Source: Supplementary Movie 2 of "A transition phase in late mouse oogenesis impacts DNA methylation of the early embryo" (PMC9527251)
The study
The authors compare fully grown mouse germinal vesicle oocytes (GVOs) sorted by chromatin arrangement: NSN (non-surrounded nucleolus, diffuse chromatin with a few dense dots), intermediate, and SN (surrounded nucleolus, a closed ring of condensed chromatin around the nucleolus). They ask how these types relate and what this means for the early embryo.

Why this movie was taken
It shows one live oocyte from an F1 hybrid female, presorted as SN by brief Hoechst staining, injected with H2B-YFP mRNA and cultured in in vitro maturation medium without the maturation inhibitor IBMX. It is the counterpart to a movie of an NSN oocyte. Left panel: transmitted light, whole oocyte. Right panel: H2B-YFP (green), a tagged histone that reports chromatin and was used instead of Hoechst to limit UV exposure. The printed clock runs from -50 to 90 min over 15 frames, about 10 min apart; the text does not define time zero. Scale bar 20 µm.

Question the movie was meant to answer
How do the chromatin and the nucleus of an SN oocyte look and change over time in maturation medium?

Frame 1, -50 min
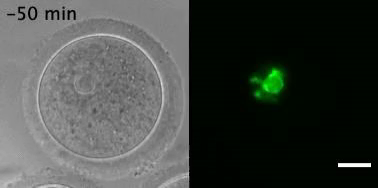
This is a fully grown mouse oocyte, about 75 µm across and enclosed by its zona pellucida, filmed around its arrest in prophase of meiosis I. Its chromosomes have already recombined and are held as bivalents inside the germinal vesicle. From other work, high cAMP keeps CDK1 inactive during this arrest. IBMX sustains that cAMP by blocking its breakdown; without the drug, CDK1–cyclin B can activate, dismantle the nuclear envelope and lamina, and drive chromosome condensation. The experiment asks how SN chromatin, a state usually linked to global transcriptional silencing, behaves once that brake is released.

For now, the oocyte still has its SN architecture. H2B-YFP marks a nearly continuous rim of dense chromatin around a nucleolus some 12 µm wide, which transmitted light shows as a smooth sphere at the same place. A thick clump sits on the rim, probably clustered heterochromatin, and a few strands and patches reach away from it, presumably toward the nuclear periphery. The persisting nucleolus and its chromatin shell suggest that nuclear breakdown has not advanced far, but the envelope itself is not clearly resolved, so its integrity is inferred. The cytoplasm is evenly granular, and no polar body is visible.

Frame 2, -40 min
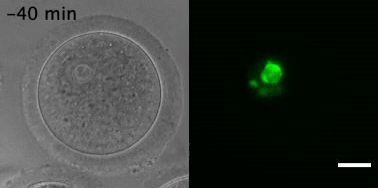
The oocyte still has its SN organisation, but the nucleolus and its chromatin shell have moved together as one body. Allowing for a small drift of the whole oocyte, they shift about 4 µm and end roughly 3 µm closer to the nearest cortex. H2B-YFP still encloses the nucleolus, and transmitted light still shows its smooth outline, so neither has begun to disassemble visibly.

The clump that projected from the shell now looks flatter against it, while the outlying chromatin has shifted into one compact spot and a fainter patch, with a clearer gap between patch and shell. The brightest outlying pieces keep much the same distance from the shell's centre, about 12 µm, but lie at a different angle around it, by roughly 30° if they are the same pieces. A turn of the nucleus, or a nucleolus sliding inside it, therefore fits better than a loosening of the chromatin; a change in focal depth could add to it, so this is not evidence of condensation. In other work, moving actin-positive vesicles push the mouse oocyte nucleus about (PMC7054987); that could drive this movement, but actin is unlabelled here.

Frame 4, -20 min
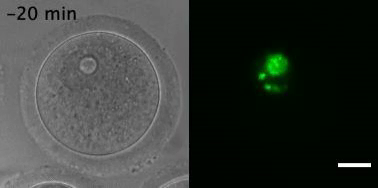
The germinal vesicle still holds a complete nucleolus, which keeps moving with its chromatin shell. Relative to the oocyte's outline they shift about 6 µm in 20 minutes, first sideways along the cortex and then, after -30 min, toward it, ending only about 2 µm closer. The transmitted-light outline of the nucleolus is now crisp, so it has probably moved toward the focal plane rather than changed structure.

The outlying chromatin travels too: the compact spot shifts about 8 µm and the patch about 4 µm, broadly the same way as the shell. The spot ends nearer the shell's centre, at 10 instead of 12 µm, and the patch farther away, at about 14 instead of 12 µm. The contents of the nucleus thus move as a loosely arranged whole, as expected if the nucleus shifts or rocks while the nucleolus moves within it; attachment of the outer pieces at the nuclear periphery remains possible. H2B-YFP on the shell looks more speckled and less like a lumpy rim, and the outlying pieces look more sharply defined. That could be early condensation, but a different view of the same shell is equally plausible. With the nucleolus still intact, there is no clear sign that nuclear breakdown has begun.

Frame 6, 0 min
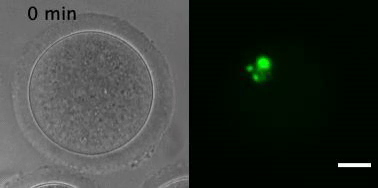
The oocyte now appears to undergo germinal vesicle breakdown, so time zero probably marks this event. At -10 min the nucleolus was fainter but still recognisable, inside a faint rounded outline about 29 µm across that is probably the nuclear envelope. By 0 min both have vanished from transmitted light, leaving evenly granular cytoplasm. The chromatin shell, which had barely narrowed by -10 min (about 13 to 12 µm), collapses to about 8 µm within these 10 minutes, becoming a brighter, more uniform ball as the nucleolar core that held it open is probably lost. Hoechst time-lapse of other SN oocytes likewise showed chromatin condensing abruptly at the nucleolar site as the nucleus broke down (PMC4016838).

The outlying chromatin behaves differently. At -10 min it still formed an arc of small spots 13–14 µm from the shell's centre, curving 3–4 µm inside the faint outline, which supports a peripheral position. By 0 min it gathers to about 9 µm, as expected if a dissolving envelope and lamina release it. CDK1–cyclin B probably drives both the disassembly and chromosome condensation, though neither it nor the envelope is labelled. A focal shift could hide the nucleolus, but would not readily explain the simultaneous chromatin collapse. Individual bivalents are not yet resolved.

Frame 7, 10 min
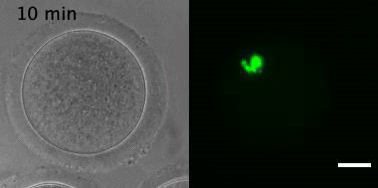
The oocyte is gathering its chromosomes into one compact mass after nuclear breakdown. The former outlying chromatin has joined a continuous, brighter arm that curves out from the dense ball, and its nearer part has moved about 4 µm closer. The tip has come in only slightly, to about 7.5 µm. Once oocyte drift is allowed for, the ball stays in place, so it is the outlying chromatin that is drawn in. The ball also narrows from about 8.5 to 7 µm, and the stronger H2B-YFP of the arm fits tighter packing, though overlap in depth would brighten it too.

Ongoing condensation probably contributes, along with forces from microtubules or actin, which help collect chromosomes in other oocytes; neither is labelled here. Transmitted light still shows neither nucleolus nor nucleus, which makes a passing focal shift a less likely explanation for their loss. The lumpy arm suggests clustered bivalents, but single ones cannot be counted, and no spindle is visible.

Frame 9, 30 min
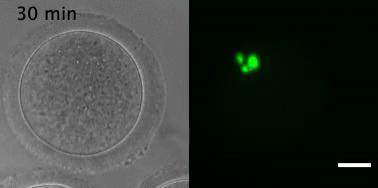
The oocyte has stopped drawing its chromatin inward and is dividing it into separate clumps, so the single mass suggested by my last note has not formed. By 20 min the H2B-YFP arm has split, leaving its outer part as an elongated body and its base pressed against the dense ball. By 30 min the base has also become a distinct lobe, its centre about 6.5 µm from the ball's, compared with about 5 µm ten minutes earlier. The outer body lies about 8 µm away, slightly farther than before, while the ball keeps its place in the cytoplasm.

Continuing condensation would shorten the chromosomes and thin the chromatin between clusters, producing such gaps. The slight spreading may instead reflect pushing by growing microtubules, which in other mouse oocytes nucleate around chromosomes after nuclear breakdown, or rotation of the group. With 20 bivalents expected, each clump probably holds several. Transmitted light shows no nucleus, recognisable spindle or polar body.

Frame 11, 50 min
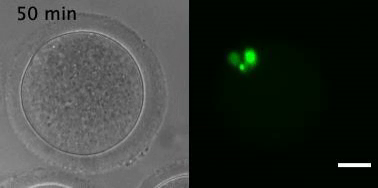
The oocyte's chromosome clusters are still spreading apart, and the whole group is now moving too. After allowing for oocyte drift, all three clusters shift about 3–4 µm, ending roughly 3–4 µm nearer the closest cortex. The dense ball, which had kept its place until now, makes most of its move in the first 10 minutes. Its centre also separates from the outer body by about 10 µm instead of 8, and from the small lobe by about 7.5 µm instead of 6.5. Spreading since 20 min fits pushing by microtubules around the chromosomes, still only a guess.

The outer body becomes broader and dimmer, more likely through loss of focus than decondensation, since the ball stays compact and bright. That implies some movement in depth. The granular cytoplasm around the clusters keeps much the same pattern from frame to frame, so a roll of the whole oocyte is an unlikely cause of the cortical shift; local actin- or microtubule-driven movement remains possible. It is probably too early for spindle migration, which in mouse oocytes usually begins hours after nuclear breakdown; no spindle or polar body is visible.

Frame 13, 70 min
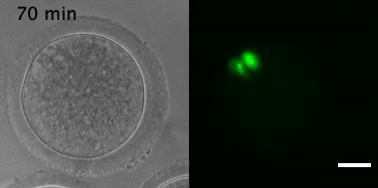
The oocyte has stopped spreading its chromosomes and is regrouping them into two neighbouring masses. In the first 10 minutes the outer cluster moves about 2 µm, toward the small lobe, and by 70 min the two form one body, their centres about 4–5 µm apart instead of 7. The lobe lengthens into a bright bar alongside the dense ball, which itself becomes more oval. A narrow dark gap remains between them, and their centres stay about 7.5 µm apart, so the regrouping joins the two smaller clusters without drawing them to the ball. The cortical shift has largely stalled once drift is removed.

This partial reversal weakens my reading of steady outward pushing. Bivalents in a cluster may be shifting along newly formed microtubules, and in other mouse oocytes chromosomes come to surround an early microtubule mass. Rotation of the group could instead make the clusters overlap in projection, especially as the outer part is still dim. Paler cytoplasmic patches appear between chromosomes and cortex, perhaps from organelle rearrangement; no spindle is recognisable.

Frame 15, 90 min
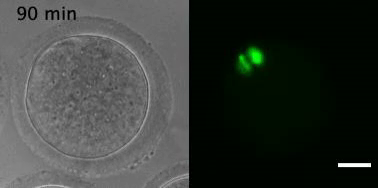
The oocyte now keeps its chromosomes in two persistent masses that seem mechanically linked. Once drift is removed, the line joining them swings one way by about 20° by 80 min and back by 90 min, yet their centres stay about 8 µm apart. The dense ball ends about 1.5–2 µm closer to the cortex, mostly through the backswing, while its partner barely approaches it. The granular cytoplasm around them turns by no more than a few degrees, so the swing belongs to the chromosome group rather than to the oocyte. Early microtubules might hold the two together and turn them, but none are labelled. This does not look like directed spindle migration.

The partner tightens as its dim outer part folds against the bright bar, making an elongated body alongside the ball. Its persistence supports regrouping, though overlap in depth remains possible. Chromatin from the former nucleolar shell probably still dominates the ball, perhaps held by clustered pericentromeric heterochromatin. At 90 min, no individual bivalents, spindle or polar body can be recognised. In other mouse oocytes chromosomes individualise within about an hour of breakdown and begin forming a belt near 2 h (PMC4501430), so this is still compatible with early prometaphase I; blur may hide single bivalents, or separation may be slow here.

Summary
A fully grown oocyte waits in meiotic prophase with its bivalents inside the germinal vesicle. From other work, falling cAMP without IBMX lets CDK1–cyclin B dismantle the nucleus and condense the chromosomes. At -50 min this oocyte shows SN architecture: H2B-YFP surrounds a nucleolus about 12 µm wide, with some chromatin lying farther out. Until -20 min the nucleolus and its shell move several micrometres together. The outlying chromatin travels too, changing its angle around the shell more than its distance from it, as a rocking nucleus or a nucleolus moving within it would produce.

The nucleolus fades at -10 min, when a faint outline about 29 µm across probably still marks the nuclear envelope. Both are gone at 0 min, as the shell collapses from about 12 to 8 µm and the outlying chromatin falls inward. This is most likely nuclear breakdown. By 10 min the chromatin forms a dense ball with an arm. The arm splits by 20–30 min, its pieces spread until 50 min, and the two smaller ones join by 70 min. At 90 min two compact masses remain, with no recognisable spindle or polar body, consistent with early prometaphase I.

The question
The movie answers this partly. In this oocyte, SN chromatin keeps its shell around an intact nucleolus from -50 to -10 min, although the outlying pieces rearrange. No change to an NSN-like diffuse pattern is seen. Between -10 and 0 min the nucleolus disappears and the shell collapses; the -10 and 0 min frames show the switch most clearly. Chromatin then sorts into clusters, ending as two masses at 90 min. In the companion NSN movie, chromatin stays spread through the nucleus until -20 min, gathers abruptly from -10 min into one irregular mass, and is in two pieces by 80 min. Nuclear breakdown is inferred here, because the envelope is unlabelled. Focal shifts and rotation blur the finer rearrangements. One oocyte of each type cannot show what is typical, or whether they mature successfully.

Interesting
First, the former shell and outlying chromatin seem to stay largely separate through 90 min, apart from close contact at 10–20 min. In other mouse oocytes chromosomes also start clustered around the nucleolus and at the nuclear periphery (PMC4501430), so prophase architecture may bias how bivalents group. I am moderately sure of the separation, but not of its cause: the NSN oocyte also ends with two masses, so two groups need not come from an SN shell. Three-dimensional imaging with photoconverted shell histone and a centromere marker could trace each group.

Second, the nucleolus and shell move about 6 µm in 20 minutes before breakdown, and the outlying chromatin shifts by 4–8 µm around them. Cytoplasmic actin could shift or rock the nucleus. The movement is fairly certain, the mechanism is not. A lamin marker would separate rotation of the nucleus from sliding of the nucleolus inside it, and an actin inhibitor would test the force.

Third, cytoplasm between the chromosomes and nearest cortex looks paler from about 60 min, and the oocyte outline there seems very slightly flattened at 80–90 min, by less than half a micrometre. Nearby chromatin may be signalling early to the cortex, perhaps through Ran-GTP, or organelles may simply be rearranging. My confidence is low. Live F-actin and organelle markers, with Ran perturbation, could distinguish these.

